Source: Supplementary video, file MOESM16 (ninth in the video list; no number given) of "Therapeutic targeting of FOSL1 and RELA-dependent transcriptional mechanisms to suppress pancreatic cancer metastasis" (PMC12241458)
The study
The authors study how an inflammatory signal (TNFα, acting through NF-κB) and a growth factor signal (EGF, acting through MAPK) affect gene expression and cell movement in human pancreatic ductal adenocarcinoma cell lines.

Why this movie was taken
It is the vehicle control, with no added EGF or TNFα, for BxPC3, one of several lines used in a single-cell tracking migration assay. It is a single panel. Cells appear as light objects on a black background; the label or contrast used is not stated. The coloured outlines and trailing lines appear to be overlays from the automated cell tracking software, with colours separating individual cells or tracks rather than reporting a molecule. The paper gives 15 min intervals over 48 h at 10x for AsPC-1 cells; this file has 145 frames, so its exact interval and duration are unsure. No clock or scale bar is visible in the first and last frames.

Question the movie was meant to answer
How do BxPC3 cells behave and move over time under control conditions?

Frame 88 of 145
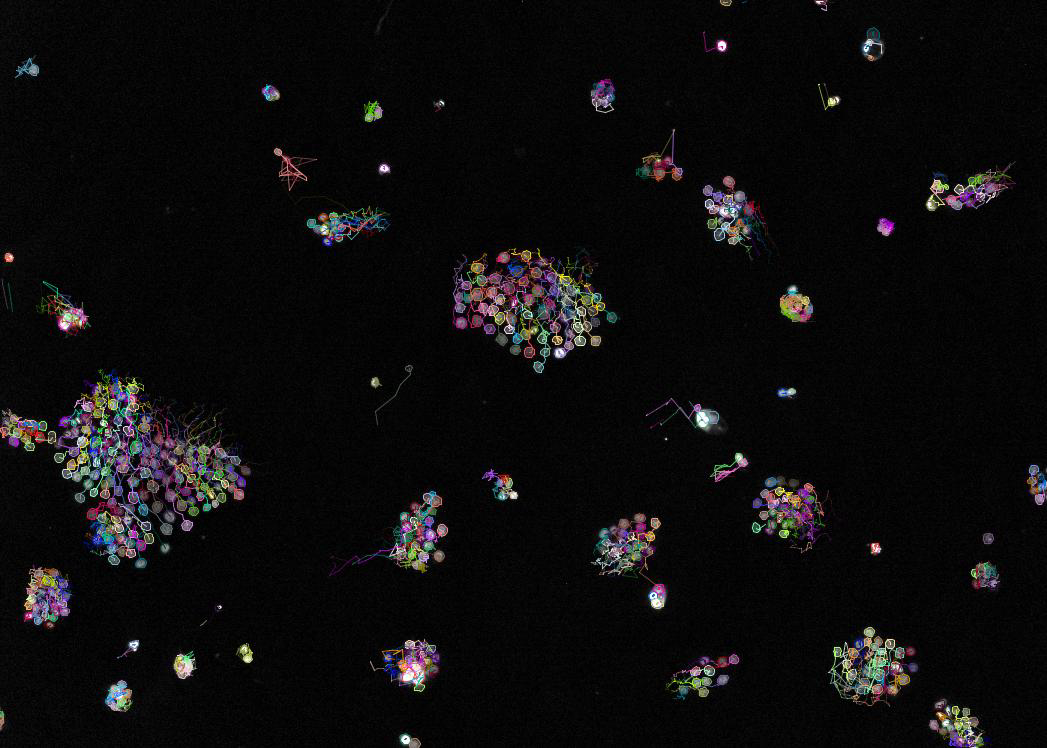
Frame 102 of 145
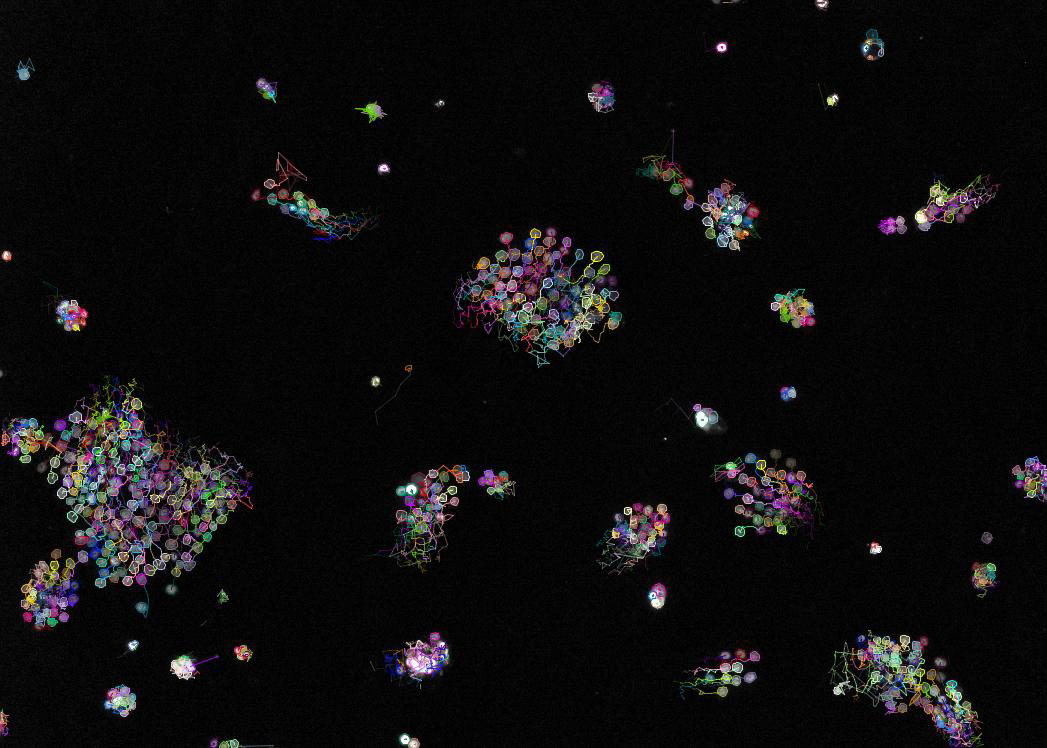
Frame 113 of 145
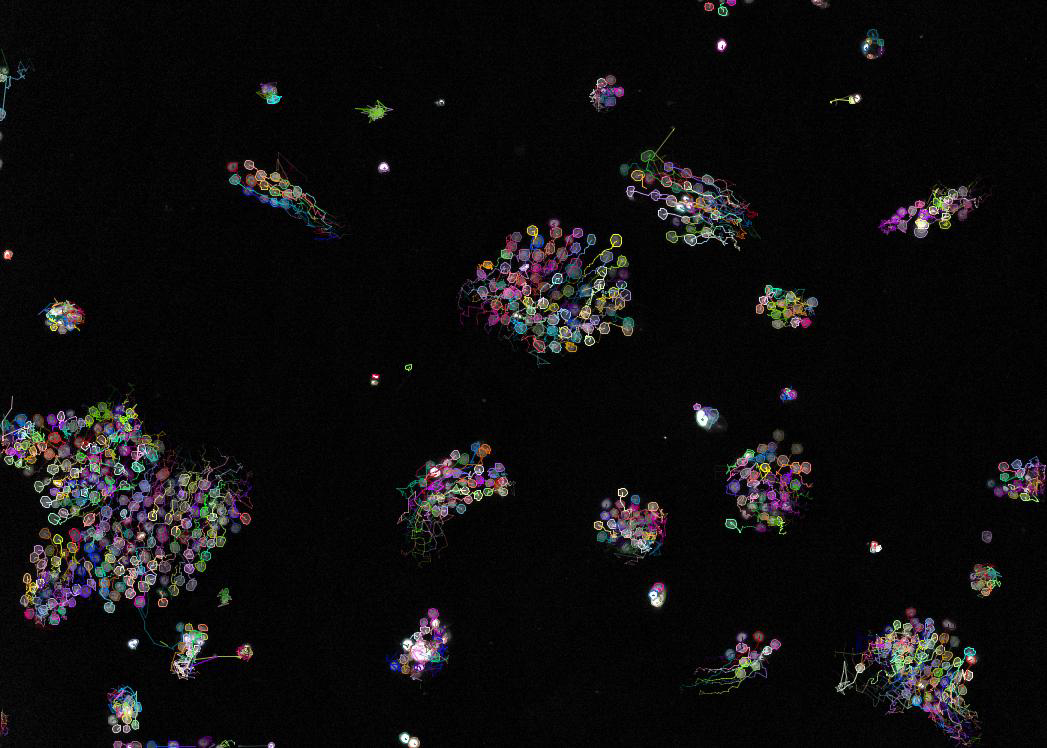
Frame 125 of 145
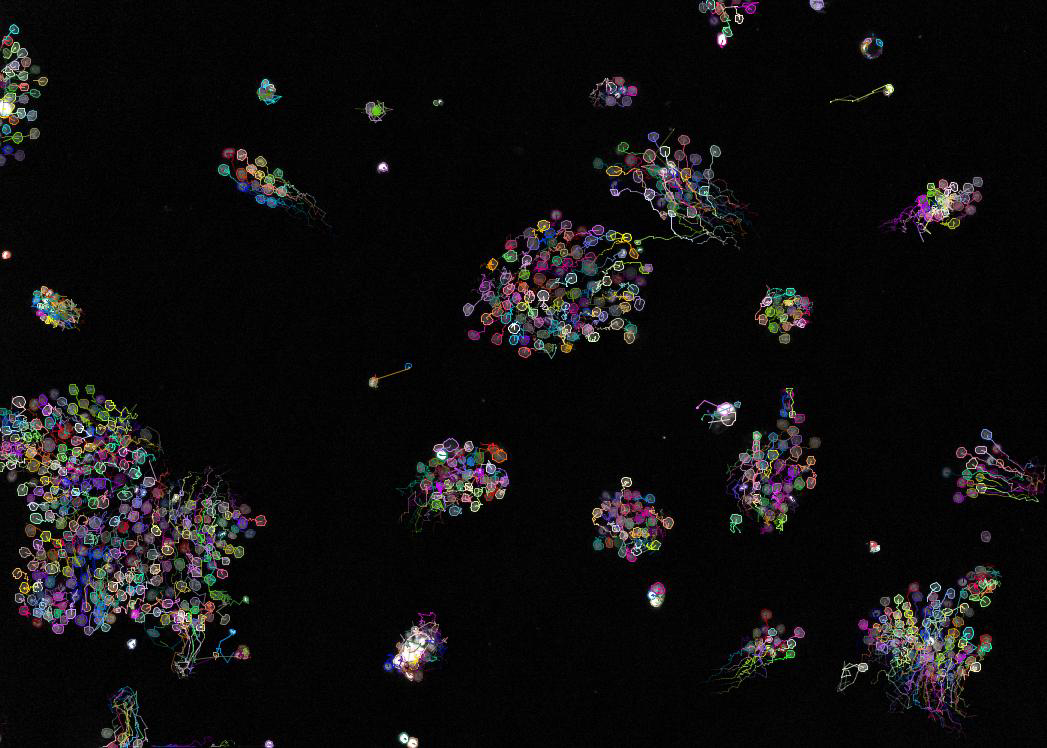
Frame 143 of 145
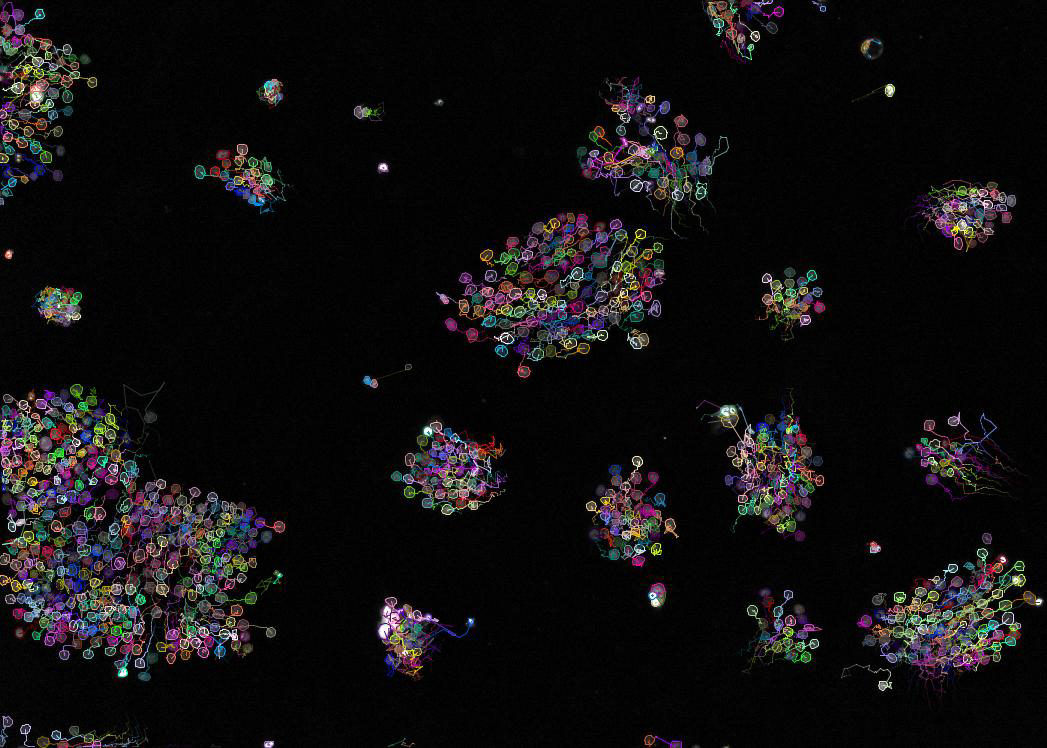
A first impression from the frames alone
A single wandering cell precedes the unfolding of a compact cluster toward the island it came from. A dim cell leaves the island's lower edge around frames 95-99 and travels down to a cluster that had stayed compact and bright since early in the movie. By frames 112-113 the cluster streams upward on near-parallel tracks and joins the island by about frame 125. A go-between cell could carry a contact, mechanical or secreted cue that reactivates a static group. The competing explanation is that the approaching island front triggers it without the visitor. There is one clear case here, so causality is inference.

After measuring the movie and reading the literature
Wandering cell arrives, then a still cluster moves
In untreated pancreatic cancer cells, one cell left a large colony, appeared to divide beside a small long-still cluster, and within about three frames the cluster streamed to the colony and joined it; whether the visitor caused this is untested, and a neighbouring cluster set off the other way at about the same time.

The causal claim cannot be tested in this movie: only nuclei are labelled, nothing is ablated, and there is one clear event. What follows separates what is seen from what is inferred.

Seen. A compact BxPC3 cluster holds its place for over 100 frames (98 overlapping 8-frame displacements, median 4.0 px, maximum 13.4). A dim nucleus leaves the large island's lower edge at about frame 96, retreats, then crosses to the cluster. At frames 107-108 it condenses and appears to divide; by 109-110 it abuts the cluster. The cluster starts at frames 110-111, moves 35.9 px between frames 107 and 115, loosens, and joins the island at about 117-120. Drift and a field-wide jump are excluded. The reader's refuting order, cluster first, is not seen here.

Counts on cause are mixed. Of three clear single-cell arrivals in the movie, two (frames 66 and 107) were followed by directed movement and one (frame 19) was not. At frame 66 the cluster was already shifting, and at (717,208) onset preceded the detected arrival. Of 25 onsets, 21 had no detected arrival in the preceding six frames, though the detector can miss some. In none of three other movies was a repeat verified by hand.

A second quiet cluster 67 px away starts at about the same time and goes down, away from the island, to nuclei entering at the bottom edge. Distance to the island front therefore does not explain both. Because those nuclei come from outside the frame, a visitor there cannot be ruled out either.

Inferred. The best reading, at about 45%, is contact-associated coalescence: still clusters are recruited when a neighbour's cell comes within reach, whether single or at a colony edge. Windows with a nucleus within 16 px moved in about 20% of cases against 4-9% otherwise. Against this, moving clusters did not consistently head for that nearest nucleus (41% at 8-16 px; about half in the other two movies), and near nuclei may be the cluster's own. A necessary visitor stands at about 20%.

The source paper uses the movie for mean speed; Fig. 2 and Supplementary Fig. S2F show no such event. The nearest known result is PMC4366230: in 3D gels, facilitator and probe cells pull smaller tumour aggregates into larger ones; PMC5338862 extends this to melanoma. What is left as new is a single 2D event with a fully detached, apparently dividing cell. Membrane imaging with ablation of visitors before contact, and unvisited clusters as controls, would decide.

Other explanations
1. Visitor is the necessary trigger or bridge: about 20%. For: gap closes f106-109, movement f110-111; similar sequence at f66, 16.9 px, all toward the single's origin; visitor's daughter, identified only by tracker colour, rides with or ahead of the front at f111-112. Against: of 25 onsets found in main, I matched a detected arrival within 6 frames before or at onset in 4 (A; 379,220; 887,673; 756,268), and by eye only the first two are clear crossings followed by directed transport; 21 of 25 had none, though the detector can miss visitors. The arrival at (752,268) gave 10.4 px, not directed, in 8 frames, although that cluster moved about 14 px from f25. At f66 the cluster's own cells were already shifting. At (717,208) the cluster's onset (f98-103) precedes the detected arrival (f105). A moves up and slightly right while the visitor came from upper left.
 The SW cluster is weaker evidence than it looks: a nucleus of unknown off-frame origin lies just below it at f109-111, so a visitor there cannot be excluded.

2. Island front or its unseen lamella, visitor incidental: about 15%. For: A moves to the island; front 45-65 px away. Against: SW, at the same time, moves away from the island.

3. Spontaneous unfolding at a random time: about 12%. For: most onsets have no detected arrival. Against: timing; >35 px in 8 frames from rest is 1.0% of 2,255 overlapping windows, but this event was picked because it was striking.

4. Local disturbance at f110: about 7%. For: two clusters start within 1-2 frames. Against: opposite directions, no field-wide jump.

5. Tracking artefact: <1%; the nuclei themselves move.

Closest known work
Nearest: PMC4366230 (opened). In 3D Matrigel, 'facilitator' and 'probe' cells leave or protrude from a tumour aggregate, contact another, and contraction pulls the smaller to the larger. Same: a single cell precedes movement and fusion of a small with a large aggregate. Differs: 3D, visible cables, many hours. Left as new: one 2D BxPC3 event with a fully detached cell that appears to divide at the target.

PMC5338862 (opened): single facilitator melanoma cell mediates fusion of small and large aggregates; in one example motion began before the cable formed. 3D.

PMC10483614 (opened): clusters of 6 of 30 cancer lines move toward each other in 3D with protrusions and outgrowths, soluble attractants proposed; the pancreatic line MIA PaCa-2 is shown as non-aggregating.

PMC4607978 (not opened; abstract opening only): chemotaxis-driven tumour cluster aggregation in 3D.

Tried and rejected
First contact detector found 0 events in main although two were visible, so discarded; a second attempt crashed. The revised one found both known cases among 12 arrivals: 4 of 12 moved >12 px (33%, baseline 13%), 8 of 12 did not; most are residents or the cluster's own cells by eye. HPAFII: 25 arrivals, 44% against 24%, but median 7.5 against 6.7 px. BxPC3 TNFa/EGF: 44 arrivals, 66% against 34%, with dense tracks and few still clusters. These were not checked by eye and do not count as repeats. L3.6pl vehicle: baseline only, 5.9% of 1,027 windows >12 px. Front distance alone is not sufficient, given SW. Drift, a field-wide jump and repeated frames rejected. Not runnable: membrane imaging, ablation, and (no calls left) hand-checking of arrivals in the other movies.

Corrected from my first draft: front range 585-598, not a steady 594-598; SW distance 67 px; SW is not proof of visitor-free onset; direction results added; contact probability lowered from 60% to 45%.

